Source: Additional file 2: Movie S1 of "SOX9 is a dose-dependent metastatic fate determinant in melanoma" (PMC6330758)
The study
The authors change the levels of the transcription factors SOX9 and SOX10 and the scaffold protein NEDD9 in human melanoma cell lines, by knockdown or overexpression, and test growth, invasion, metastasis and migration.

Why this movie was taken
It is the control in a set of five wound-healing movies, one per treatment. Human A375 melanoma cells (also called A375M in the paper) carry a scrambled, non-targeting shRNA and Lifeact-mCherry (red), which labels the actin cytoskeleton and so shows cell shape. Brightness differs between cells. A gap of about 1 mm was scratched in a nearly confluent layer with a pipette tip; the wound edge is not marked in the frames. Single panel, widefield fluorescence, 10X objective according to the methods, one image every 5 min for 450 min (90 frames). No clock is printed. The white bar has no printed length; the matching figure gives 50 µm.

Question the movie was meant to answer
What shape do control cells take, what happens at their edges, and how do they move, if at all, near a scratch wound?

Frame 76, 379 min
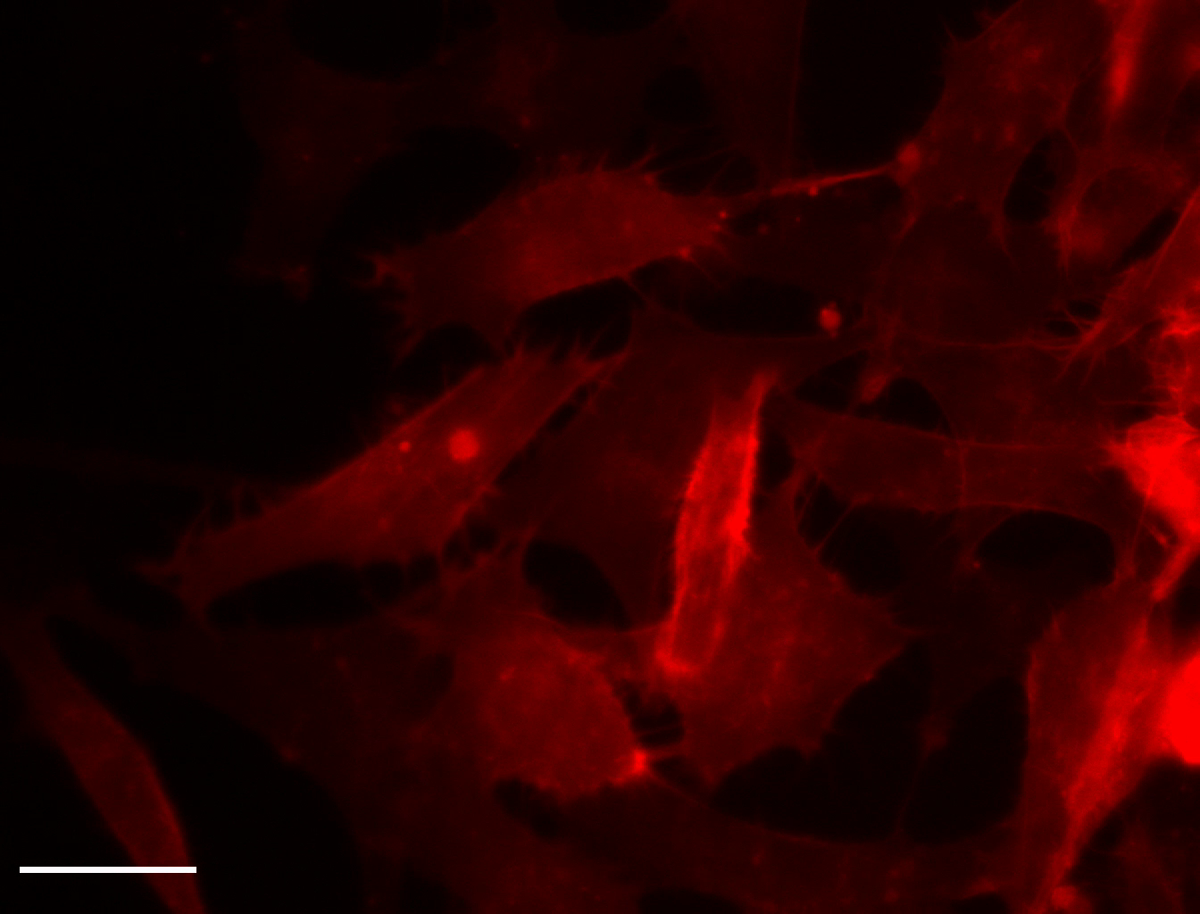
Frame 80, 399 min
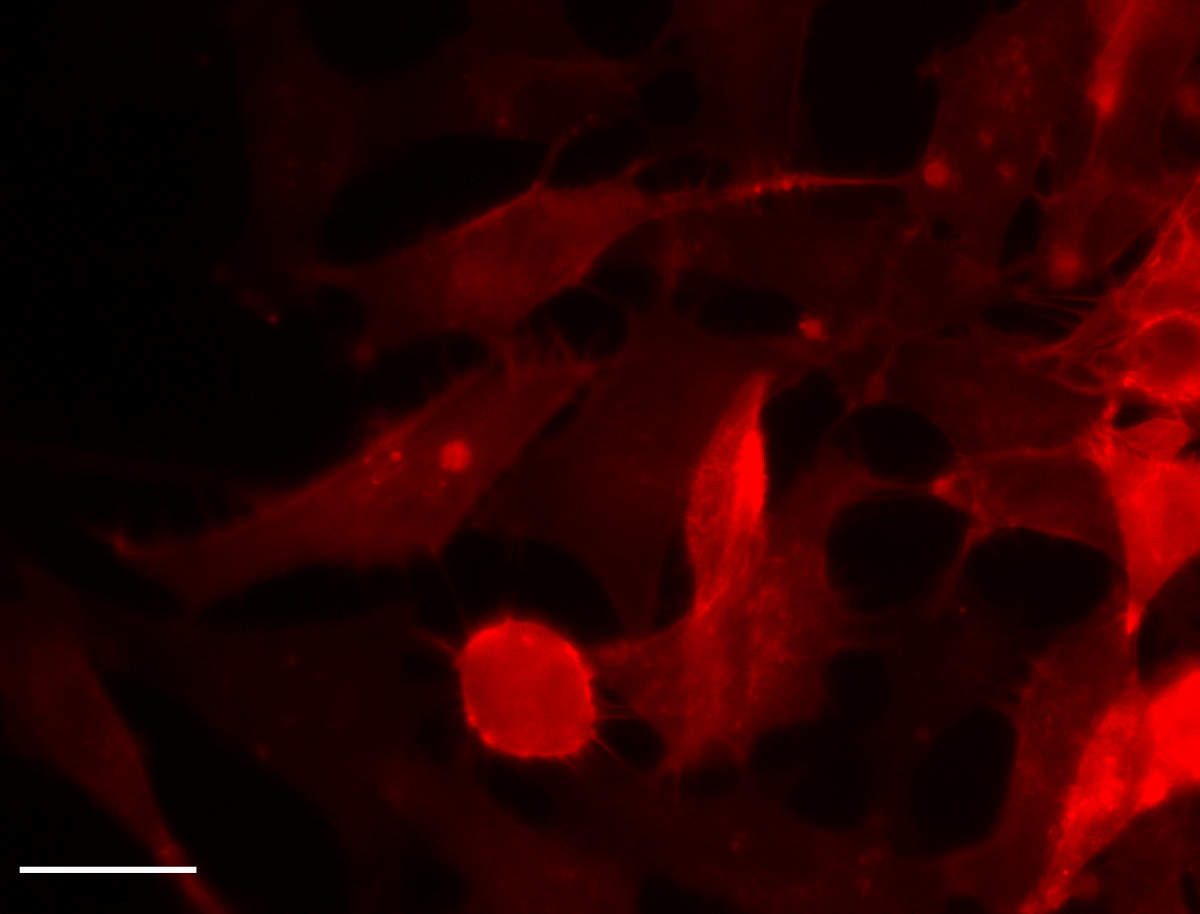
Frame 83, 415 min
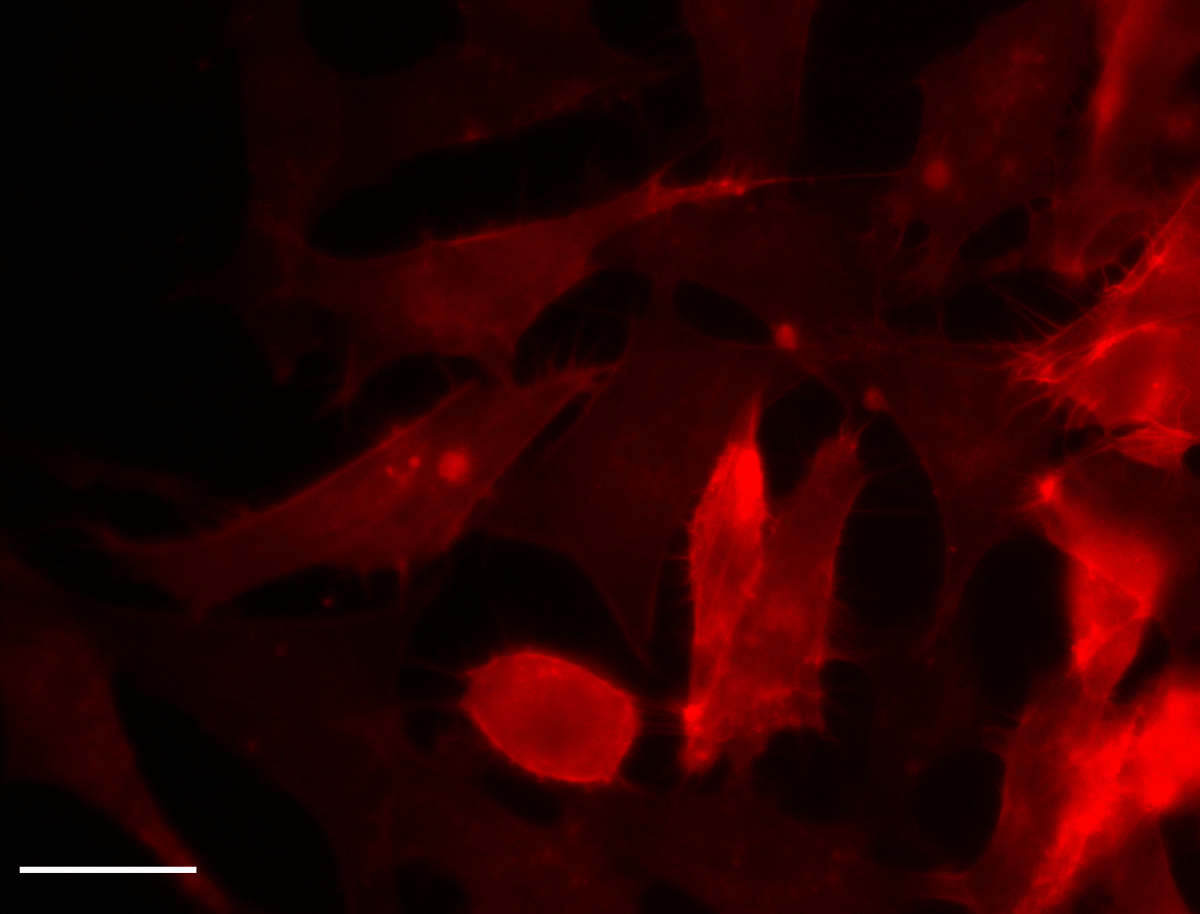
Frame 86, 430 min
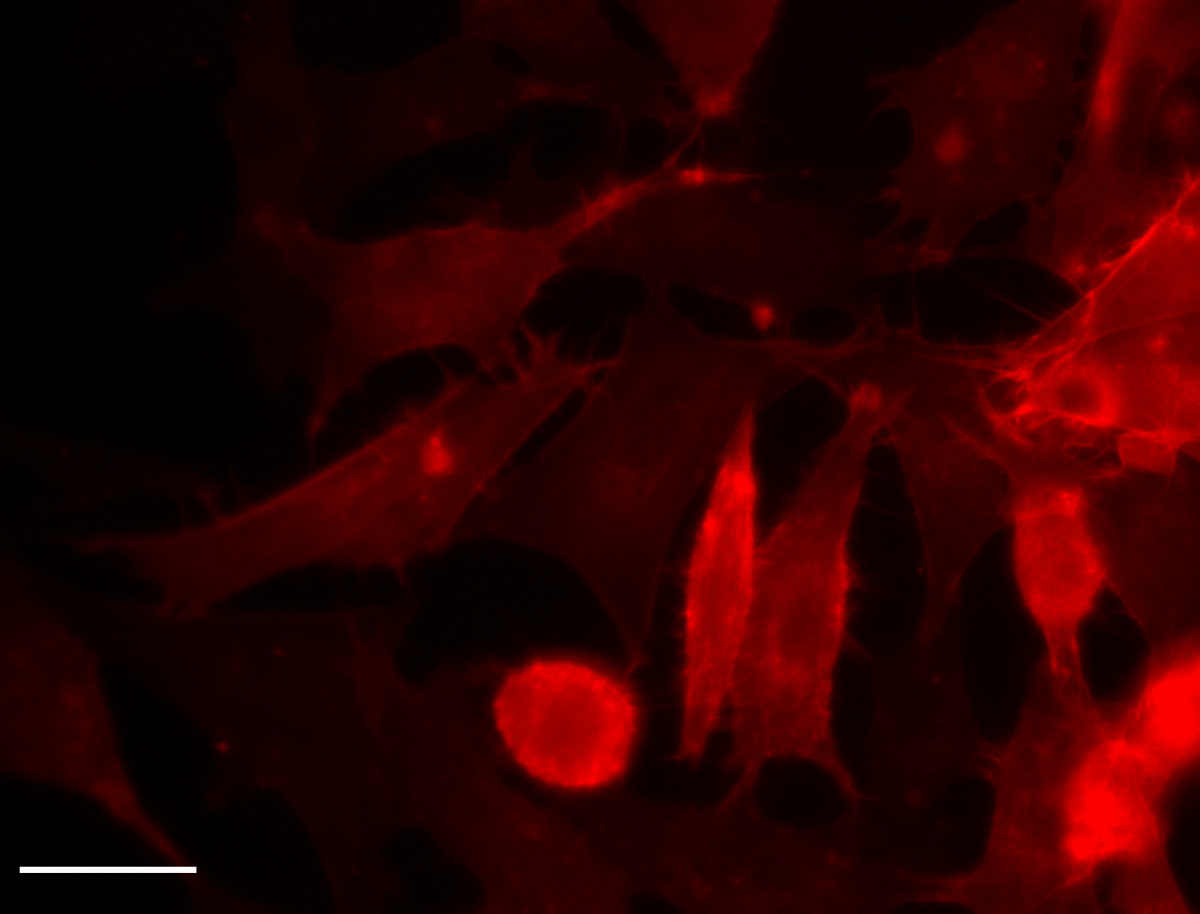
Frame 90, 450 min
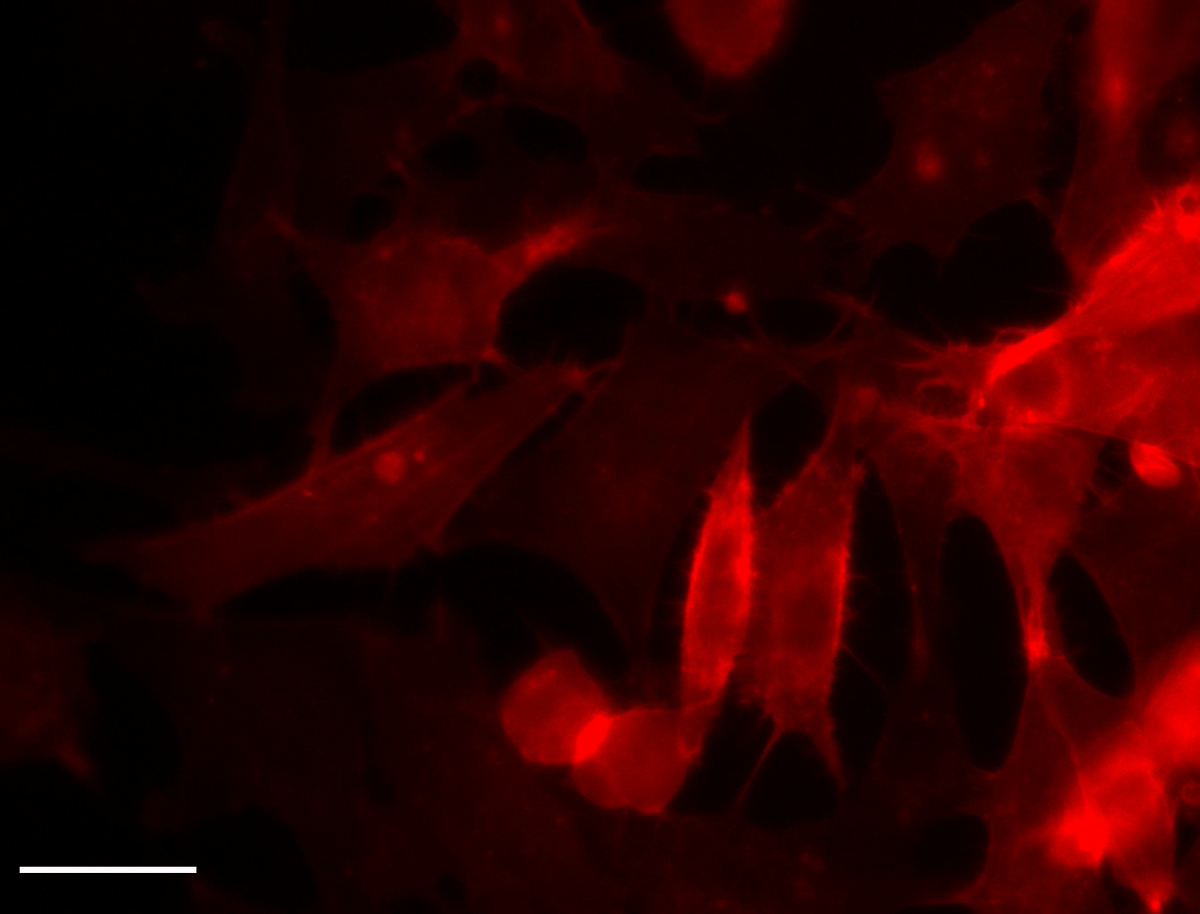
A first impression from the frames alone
The brief oval stage during mitotic rounding lies on the axis along which the cell later divides. The cell is obliquely elongated at 394 min, almost spherical at 399 min, oval again at 404-415 min, circular by 430 min, and splits at 445-450 min. By eye, the interphase long axis, the transient oval and the line joining the daughters run in nearly the same direction, although the cell was round twice in between. In other systems retraction fibres keep a memory of interphase shape and orient the spindle. My inference is that the oval shows those strands, seen at its ends, pulling unequally, so the same anchors may set the division axis. The first division agrees less closely: its axis is roughly 30 degrees from the shape before rounding. The oval could instead be an abortive elongation or early spindle-driven stretching.

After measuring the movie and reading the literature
Cells divide along their last oval shape
In two control melanoma cells (and two cells of a sister movie) the last oval shape before full rounding lay within about 16 degrees of the line on which the cell then split, a link already published in other cell lines; the three control cells seen rounding also snapped towards round, stretched back out within five to ten minutes, and only then rounded up slowly.

What is untested comes first. Whether anchors or retraction fibres set the division axis cannot be decided here: there is no spindle, chromosome, adhesion or tension label and no cutting experiment. The interpretation stays open; the shapes can be checked.

The observation holds. A control A375 melanoma cell shortens obliquely, becomes nearly round at 399 min, is oval at 404-415 min, rounds and divides at 445-450 min. Fitted ellipses put the interphase cell at 34-49 degrees, the oval at 20-26 and the division at 27-29. Two corrections: the cell kept 13-20% elongation at both 'round' stages except one frame, and at low thresholds a touching neighbour turns the oval to 5-9 degrees, no better than the interphase shape. The first dividing cell has an oval too, at 33 degrees against 17 at division, nearer than its interphase shape (42-49), although its outline swung to about 9 degrees just before dividing.

In the SOX9-rescue movie both measurable divisions follow the late oval, one in a saturated cell that had turned by about 60 degrees, the other never having turned. So 4 of 4 divisions lie within 16 degrees, but the oval is clearly the better guide in only 2 of 4. The two control cells alone give p about 0.06, chosen after viewing.

The oval is true re-elongation. After the first snap, all three control cells seen rounding lengthen again by about 6-10 um, then round slowly. Drift, focus and splicing do not explain it. Against it as a general rule: neither SOX9-rescue cell rebounded, the third control cell was cut by the frame edge and not seen to divide, neighbours touched all three, and cells without clear mitosis also contract and respread.

The best reading is uneven release: the most firmly held ends let go last, the oval displays that grip, and the spindle follows. Neighbour pull is a serious rival for the stretch.

The source paper reports only migration; its Fig. 7 skips the rounding stages. The axis rule is published. PMC12193269 calls it the long prometaphase axis and shows, in HeLa and NIH/3T3, that it predicts division better than interphase shape. PMC4910015 ties edge retraction to the spindle axis and PMC7614879 covers fibres as shape memory. What is left is a small confirmation in melanoma cells, plus a snap-and-rebound I did not find described, seen in one movie. Imaging isolated cells every 10-30 s with myosin, calcium and nuclear-envelope markers would decide whether it is intrinsic to mitotic entry.

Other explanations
1. Chance agreement: p 0.064 for the two control cells, post hoc. About 20%. 
2. Neighbour pull or adhesion: in cell 2 a neighbour's process touches the right end at f81-82, the cell rounds once contact is reduced to strands (f83-84), and the body drifts right and down; cell 1 and the top cell keep neighbour strands too. Against: cell 1's thick lower tether lies off its oval axis. About 35% as main driver of the stretch; compatible with anchoring. No isolated cell was available to test it. 
3. Early spindle-driven stretching: the oval precedes the furrow by 30-70 min and the cell nearly rounds in between. About 5%. 
4. Calcium-triggered actin reset, reversed within minutes (PMC5140269, abstract only): fits the speed; no calcium signal here. About 15% as trigger. 
5. General contraction and respreading not special to mitosis: cells with no clear division also contract and respread. Against: cells 1 and 2 rebound only partly, round and divide. About 15% for the rebound; quite open for the top cell. 
6. Artefact (focus, splice, saturation, drift): neighbours stay continuous, shifts at most 0.6 px, three cells at three different times. Under 3%.

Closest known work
PMC12193269 (opened at matching passages) is nearest and makes the same claim: the 'long prometaphase axis', the last axis of anisotropy before full rounding, set by variable edge retraction, predicts spindle orientation better than the interphase axis in HeLa and NIH/3T3, significantly so when they differ by more than 15 deg; attributed to retraction-fibre force. Left as new: only A375 melanoma as another cell line, plus the snap-and-rebound, which the passages read do not mention. 
PMC4910015 (opened at passages): edge-retraction velocity during rounding predicts the axis in HeLa, via caveolin-1/RhoA; it credits rapidly retracting edges, not slow ones. 
PMC7614879 (opened at passages): retraction fibres guide the spindle and hold memory of interphase shape; oncogenic Ras severs them through contractility. 
PMC7521479 (not opened; abstract): spindle aligns with interphase axis; cell-intrinsic cortical patterning. 
PMC3763371 (not opened; abstract): Ect2/RhoA starts rounding in prophase. 
PMC5140269 (not opened; abstract): transient calcium-mediated actin reset.

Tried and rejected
Low fixed thresholds joined cell 1 to its neighbour (false 58 deg, AR 2.5 at f33); repeated with larger openings. The f90 ellipse of cell 2 merges with a neighbour and was discarded; f88-89 used. Drift, focus and splice tested and rejected. Cases against a mitosis-only event: the right-hand bright cell at f83-90 contracts and respreads without clear mitosis, and in the NEDD9-rescue movie a bright cell contracts at f64 and respreads by f86 with no clear furrow. A doublet in the NEDD9 movie had no resolvable rounding or division. Not run: a systematic search for contraction-rebound in all non-dividing cells.

